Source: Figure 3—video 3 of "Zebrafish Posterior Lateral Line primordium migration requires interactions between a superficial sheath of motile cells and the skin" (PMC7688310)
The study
The primordium is a group of about 100–150 cells that migrates along the embryo in a channel between the skin and the somites. The authors image living, anaesthetised zebrafish embryos to examine primordium cells lying directly under the skin, and test what Fgf signalling and the overlying skin do in the primordium.

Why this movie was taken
It is part of the basic description of actin in protrusions of these superficial cells; no drug treatment or skin removal is mentioned for it. The embryo is TgBAC(cxcr4b:lifeact-citrine), in which LifeAct-Citrine labels F-actin in primordium cells (shown in grey, brighter where there is more label). Single panel: a Z-projection of processed Airyscan confocal images taken next to the skin. 100 frames, 1 s apart, printed clock 0 to 99 s. Scale bar 5 µm. The direction of primordium migration is not marked in the frames, and the exact embryo age is not stated.

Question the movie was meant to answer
How does the F-actin signal in superficial cell protrusions behave from second to second?

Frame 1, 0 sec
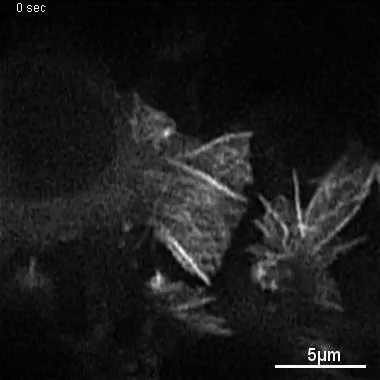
Superficial cells of the primordium are spreading thin actin-rich sheets and spikes into the narrow space beneath the skin. LifeAct-Citrine binds F-actin, so brightness reports local filament density, not the membrane itself. In crawling cells generally, Arp2/3 nucleates the branched network that pushes a lamellipodium forward, while formins and bundling proteins such as fascin build the parallel bundles of filopodia; myosin and cofilin help draw back and dismantle the actin. Here, second-by-second imaging can show whether such protrusions grow, sweep, fold or turn over.

One cell has a broad lamella, about 5 µm deep, whose F-actin forms a fine, mottled mesh crossed or bordered by three bundles roughly 3.5–5 µm long. The bundles reach the free margin, like ribs stiffening the sheet, though a folded or upturned edge could also look like a bright line. The neighbouring protrusions, probably from another cell, splay from a common base as separate spikes and a narrow sheet edged by bundles, beside a compact, curled F-actin patch. A dark gap separates the two sets, so they do not visibly overlap. Cell bodies are faint, probably because they lie mostly below this superficial projection. One frame cannot tell which edges are advancing, and migration direction is unmarked.

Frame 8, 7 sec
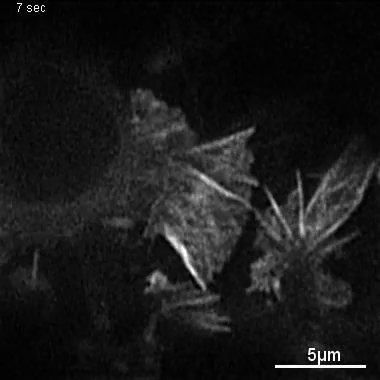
The cells are remodelling their protrusions within seconds: edges advance while the F-actin behind them flows rearward and the bundles bend and merge. The broad lamella pushes out by roughly 0.5 µm along its free margin, and its small upper lobe spreads by about 1 µm as a bright F-actin spot there disperses. At the same time, texture in the lower part of the sheet slides toward the cell body at about 0.08 µm/s. New filaments must therefore be added near the edge faster than they are carried back, probably by branched-actin assembly, although unfolding of the sheet could contribute. A short new spike also emerges from the margin between the upper two bundles.

The bundles are not rigid ribs. The upper one straightens and tilts, while the lowest swings about 10° away from the neighbour and changes from two parallel lines into one thicker, brighter, slightly bent bundle. Crosslinkers may be zippering the filaments together, or the sheet's edge may be folding over, which would also raise brightness.

In the neighbour, a kinked spike straightens, and the curled patch opens into a ragged fringe. The middle bundle's tip now meets this neighbour, closing the earlier gap at one point; adhesion there is unproven.

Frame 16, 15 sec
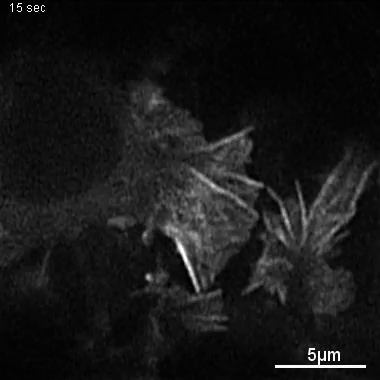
The broad lamella keeps advancing while a new rib is built and carried rearward with the flowing mesh. The short spike between the upper two bundles roughly doubles in length, to about 2.5 µm, mostly by extending back into the sheet while its tip moves forward only a few tenths of a micrometre. Bright marks near its tip travel inward at about 0.09 µm/s, so filaments are being added at or near the tip and drawn back. That flow covers only about half of the inward lengthening; crosslinkers may gather existing mesh filaments into the rest of the root, although a deepening fold could look similar. The lowest bundle splays into diffuse mesh at its base, while its outer part stays dense, straightens and swings a further 10° or so away from the neighbour.

In the neighbour, a rounded lobe spreads and fills with F-actin, while the upright spike gradually shortens by about 0.6 µm, so growth and loss occur side by side. The middle bundle's meeting with this neighbour was brief: a gap has reopened there. The new rib now almost touches another spike, which bends in the last seconds, perhaps from contact, though its own buckling or sweeping is equally possible.

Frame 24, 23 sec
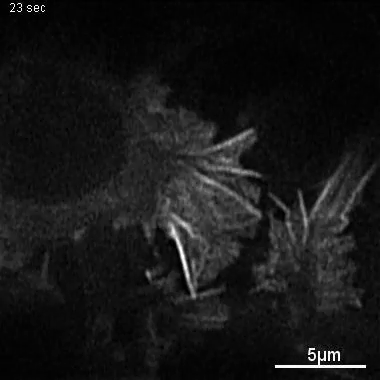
The broad lamella is shifting from spreading to local withdrawal while its bundles persist. The web between its upper bundle and the new rib shrinks back by about 0.7 µm, leaving the rib tip projecting, and the lower margin turns from smooth to scalloped. Mesh across the middle and lower sheet flows rearward at about 0.11 µm/s, roughly twice as fast in the middle as in the previous interval, which would favour withdrawal wherever assembly does not keep pace. The small upper lobe still advances, so control of the edge is local.

The new rib lengthens again at its root, to about 3 µm, as its bright marks continue to move inward from a nearly stationary tip, as expected for tip addition plus rearward flow. A second short bundle, nearly 2 µm long, condenses in the mesh beside the lowest bundle's base, so the earlier splaying there was followed by rebundling.

The rib's tip lines up end-to-end with the neighbour's bent spike for several seconds, then swings away. The spike stays kinked, even more sharply, after parting, so continued pushing cannot be what holds the bend. The neighbour's rounded lobe meanwhile spreads into a ragged, finely striated sheet.

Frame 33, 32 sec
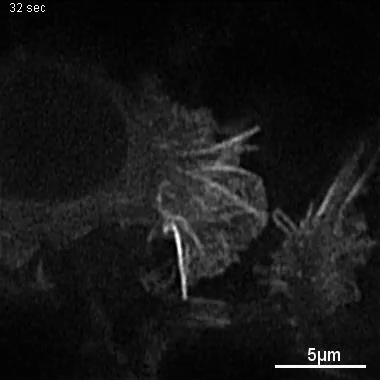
The broad lamella re-expands, so the withdrawal in the previous interval was brief, and its bundles are absorbed into the sheet. The outer margin advances by about 0.4 µm, filling the scallops to form a rounded front. Because the mesh still flows rearward at 0.08–0.09 µm/s, assembly near this margin must be running faster than the flow, though flattening of the sheet could add to the advance. The new rib still projects at 29 s, then curves into the advancing margin by 30–32 s. The middle bundle also stops projecting and dims, suggesting loss or dispersal of its filaments, although tilting out of the projected layer could also dim it. Above the rib, the web keeps receding and exposes a short spike.

The lowest bundle keeps turning away from the neighbour, by about 8° here and about 30° since the start, and the sheet withdraws from its tip. The short bundle beside it lengthens slightly and continues into a curved F-actin rim, possibly a fold.

In the neighbour, the kinked spike's outer segment meets an adjacent bundle at the tip, making a narrow hairpin. The upright spike bends, then its visible length falls from nearly 3 to about 1 µm, partly because mesh spreads over its root.

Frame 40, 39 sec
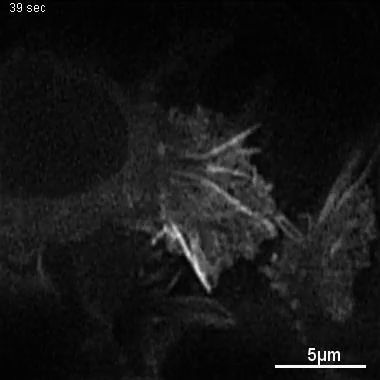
The broad lamella shifts its advance toward the neighbour while its lowest bundle reverses its slow outward turn and sweeps inward as a unit. The bundle barely moves until 34 s, then pivots about 20° around its base by 39 s. Its tip travels about 1.4 µm, but its length stays near 4 µm, so tip growth cannot explain the sweep. Pulling by the attached sheet or membrane, or torque from actomyosin at the root, is more likely. The sheet rejoins its tip, and the short bundle beside it loses its distinct outline, probably by dispersing or merging. A small bright patch starts to form on the outer side of the bundle's root.

The middle bundle brightens toward its tip and, with the nearby margin, pushes out about 1 µm, so its earlier dimming was not lasting disassembly. Rearward mesh flow slows to about 0.04 µm/s here, which would let assembly push the edge further. From 36 s this edge abuts or overlaps the neighbour's hairpin, which keeps its shape; the projection cannot show adhesion.

Farther up, the rounded front breaks into small teeth as the new rib loses its curved outer end, while the recessed web refills. The neighbour's sheet spreads along its far side and thins near the lamella.

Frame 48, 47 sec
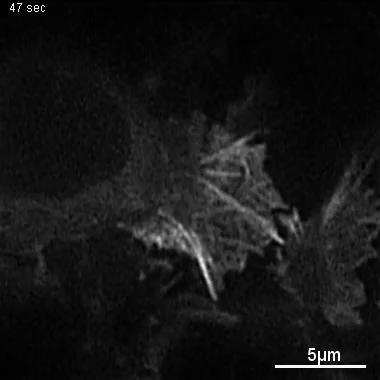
The broad lamella opens a new front beside its lowest bundle, whose root unravels as the sheet there spreads. The bright patch that had begun on the bundle's outer side roughly doubles in area and by 47 s is a mottled, ragged fan about 3 µm wide. The straight bundle becomes a bowed cable splitting into several strands at its base, with its outer part still dense and swung back about 10° away from the neighbour. Branched assembly probably builds the fan, perhaps from filaments splayed off the bundle, though an unfolding edge could add to it.

The upper and middle bundles lose roughly 1 µm or more of visible inner length, by disassembly, dispersal or sinking below the projection. The middle bundle's tip nevertheless advances about 0.8 µm and projects as a bright point.

The web beside the new rib fills out. A curved bundle at the rib's end drifts rearward by about 0.4 µm, with the mesh around it, while the edge grows about 1 µm beyond it. New actin is therefore being added ahead of it.

The neighbour's hairpin fills with F-actin at its end and then swings upright as two short strands, and a gap opens between it and the lamella. The middle bundle's tip still appears to abut the neighbour's dimmer edge.

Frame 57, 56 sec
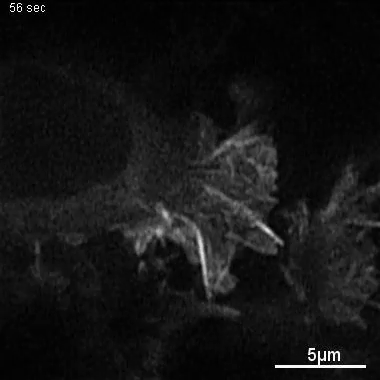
The broad lamella runs a clear actin treadmill, its F-actin moving rearward against an advancing edge. The curved bundle at the new rib's end moves about 0.8 µm toward the cell body while the margin ahead advances about 0.6 µm. Mesh texture around it moves the same way at 0.07–0.08 µm/s, so this is retrograde flow of the network rather than one bundle sweeping sideways. Assembly at the edge and perhaps myosin pulling would drive it. The rib itself fades from about 52 s, probably by disassembly or dispersal, and the upper bundle bows. The web at the corner facing the neighbour withdraws from about 50 s, widening the gap.

The middle bundle's tip holds its position as a dense stretch of F-actin extends inward from it, and a rounded lobe grows beside it. The neighbour's edge separates from this tip at about 55–56 s. Another lobe spreads along the lowest bundle toward its tip, and the margin between the lobes recedes into a cleft. The lowest bundle swings about 10° further away from the neighbour, bending sharply at its root. Beside it, the fan keeps enlarging until about 54 s and then breaks into strands and bright clumps.

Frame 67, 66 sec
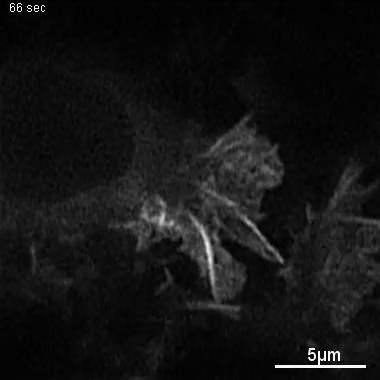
The broad lamella is resolving into separate projections as sheet is lost between its bundles and rebuilt beside them. The web between the upper front and middle bundle recedes by roughly 1 µm, while the middle bundle swings about 10° and its tip moves sideways by about 1 µm. Its bright segment lengthens inward, from about 2 to nearly 4 µm. The inner end of that segment retreats at about 0.12 µm/s, close to the surrounding mesh flow of about 0.1 µm/s, so the bundle is probably growing at its tip and being carried back; gathering of mesh filaments need not be invoked. The neighbour sends out a small pointed F-actin process that meets this tip at about 64–66 s; adhesion is unproven.

The lowest bundle loses its sharp root bend and relaxes into a smooth curve, suggesting that side load has eased or its hooked filaments have detached. Beside it, a crumpled lobe fills into a rounded sheet from 59 s, probably by branched assembly or unfolding.

The upper bundle separates into a straight, projecting spike and a curved strand. The rib's curved bundle disperses as it nears the base of the sheet. The fan's clumps gather into a bright arc, which opens into a ring at 66 s, perhaps a ruffle.

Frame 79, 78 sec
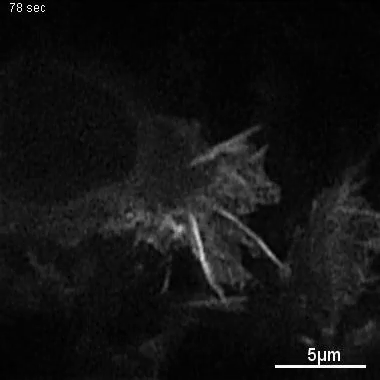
The broad lamella is losing sheet while its F-actin consolidates into straighter, more isolated bundles. The upper bundle's spike and curved strand join from the root outward by about 74 s, forming one thick cable that pivots roughly 15° and extends inward by nearly 1 µm. Crosslinkers probably zipper the strands together. The web between this cable and a neighbouring spike recedes, leaving a notch.

The middle bundle's tip moves only a few tenths of a micrometre and stays against the neighbour's small F-actin process, which rounds into a knob capping it; this apposition persists through the interval, though the projection cannot prove adhesion. The bundle's flanking web thins and by 78 s largely withdraws, exposing a bowed, filopodium-like shaft. The sheet beside the lowest bundle becomes ragged and streaked.

The lowest bundle's root bends sharply again by 72–74 s; its hooked end then fades while the shaft stays bright, straightens and pivots about 10° toward the neighbour. This favours severing or detachment of bent filaments over simple unbending.

The ruffle-like ring breaks up; bright F-actin gathers briefly in a loop near that root, then compacts. In the neighbour, mesh fills in around the upright spikes, blurring them.

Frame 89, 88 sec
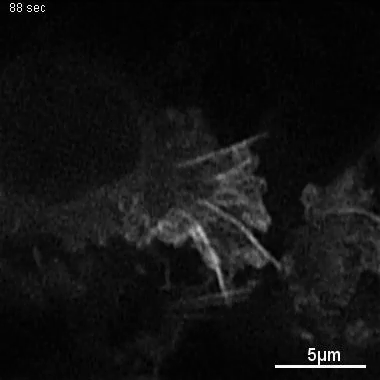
The broad lamella rebuilds sheet around its isolated bundles, so the consolidation at 78 s was temporary. The upper front pushes roughly 1 µm toward the middle bundle while its edge facing the neighbour draws back by up to 1 µm. Sheet thickens along the middle bundle's exposed shaft from about 83 s while withdrawing from the lowest bundle's outer part. Branched assembly is probably shifting along the margin, although the sheet may also be sliding or folding.

The upper cable thins, straightens and pivots about 7°, extending inward by nearly 1 µm. In the middle bundle, bright stretches travel inward from the tip at about 0.1 µm/s while the tip itself pulls back only 0.2–0.3 µm, so filaments are being added near the tip and carried rearward. That tip stays capped by the neighbour's F-actin knob throughout, an apposition now more than 20 s old.

The lowest bundle's inner half broadens and splits into parallel strands, mainly after 85 s, suggesting lost crosslinks. Its tip hardly moves where it crosses a faint transverse F-actin line; attachment is unproven. Near its root, the clumped actin opens into a smooth, rounded lobe.

In the neighbour, spikes give way to blunt lobes while a curved bundle becomes more distinct.

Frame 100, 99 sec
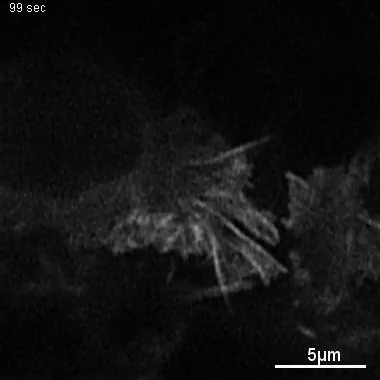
The superficial protrusions are still turning over as the recording ends, with sheet and bundles converting into each other while the mesh keeps flowing rearward. The broad lamella's upper front narrows into a tongue that advances about 1 µm alongside the middle bundle while the margin farther up recedes by a similar distance. The web flanking that bundle also pushes out about 1 µm. By 94–95 s its far edge sharpens into a second rib, probably by bundling of mesh filaments, though a folded edge is possible.

The lowest bundle does the reverse. Its thick inner half splays into mesh by about 94 s, leaving one thin shaft whose tip reaches slightly beyond the faint transverse line, so the line does not block it. Beside its root, separate lobes join into a ragged, striated sheet about 5 µm wide. Branched assembly, perhaps using released filaments, probably builds it.

The neighbour advances roughly 1 µm into the gap farther up and forms a short edge bundle as its curved one fades. At the middle bundle's tip the opposite happens: its apposition with the neighbour's F-actin knob ends at about 92–93 s, and a narrow gap remains. The cells thus approach at one site while separating at another.

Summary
Superficial primordium cells extend thin F-actin sheets, ribbed by dense bundles, beneath the skin. In the broad lamella the mesh flows continuously toward the cell body, at about 0.04–0.12 µm/s, while new F-actin is added near the margin and at bundle tips; branched assembly and crosslinking are the probable mechanisms but were not tested here. The lamella advanced from 0 to 15 s while a new rib formed, receded locally by 23 s and re-expanded by 32 s. Its lowest bundle turned about 30° away from the neighbour over 0–34 s, then pivoted about 20° back at 34–39 s. A ragged fan grew beside that bundle's root from about 36 to 54 s, then broke up. Sheet was lost between bundles by 66–78 s, leaving the middle bundle filopodium-like, and was rebuilt from 83 s. That bundle's tip abutted a small F-actin process of the neighbour from about 65 to 92 s. By 99 s the lowest bundle had thinned to one shaft beside a new striated sheet about 5 µm wide. The upper front had advanced more than 1.5 µm by 66 s and lost most of that by 99 s, while margin beside the lower bundles ended farther out.

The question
F-actin in these protrusions reorganises within seconds, and differently at neighbouring sites. Mottled sheet advances and recedes by about 0.5–1 µm over several seconds, above a steady rearward flow of 2–7 µm/min, within the range reported for lamellipodia of cultured cells (0.5–7 µm/min; PMC2535565). Bundles form, bend, pivot, merge and splay, and the middle and lowest ones remain recognisable for most or all of the recording. Lamellipodium-like and filopodium-like forms therefore occur in one protrusion and interchange. The frames at 0, 23, 47, 66 and 99 s show the range; 34–39 s shows the speed of a sweep and 42–75 s the rearward flow along the middle bundle. The movie answers clearly for appearance and dynamics in these protrusions, but only partly for superficial cells in general. It cannot show directional bias, since migration direction is unmarked, or fully separate assembly from folding. Gradual dimming, about 35% overall and perhaps bleaching, limits brightness comparisons.

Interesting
1. Bundles lengthen inward by treadmilling. Bright marks on the new rib (8–29 s) and middle bundle (48–98 s) travelled from a nearly stationary tip toward the cell body at about 0.09–0.12 µm/s, similar to the surrounding mesh. This points to addition at the tip with rearward flow; gathering of mesh filaments may add to the rib's root. Confidence is high for the flow and moderate for where subunits are added. The flow was slowest, about 0.04 µm/s, at 32–39 s while the front advanced, as a clutch to the surroundings would predict, but this is one episode. Photobleached marks, with myosin or adhesion perturbed, would test it.

2. Bundles pivot and fail at their roots. The lowest bundle turned slowly one way and quickly back at nearly constant length, bent sharply at its root (56 and 72–74 s), then lost its hooked end. In growth cones, tip assembly combined with retrograde flow has been proposed to move bundles sideways (discussed in PMC7296148); here rearward flow may also press filaments into the root until they buckle, with cofilin severing them. The swings are clear; the cause is a guess. Myosin imaging, laser cuts and acute myosin or cofilin perturbation could test it.

3. Approaches to the neighbour vary in duration. Some lasted only seconds, as at 7–11 s, but the middle bundle's tip stayed against the neighbour's F-actin process for about 25 s before parting. Lateral holding at that tip could be adhesion or coincidence, and overlap at different depths cannot be excluded; confidence is low. Two-colour mosaic membrane labelling with an adhesion marker, comparing withdrawal rates after contact and without it, would test this.

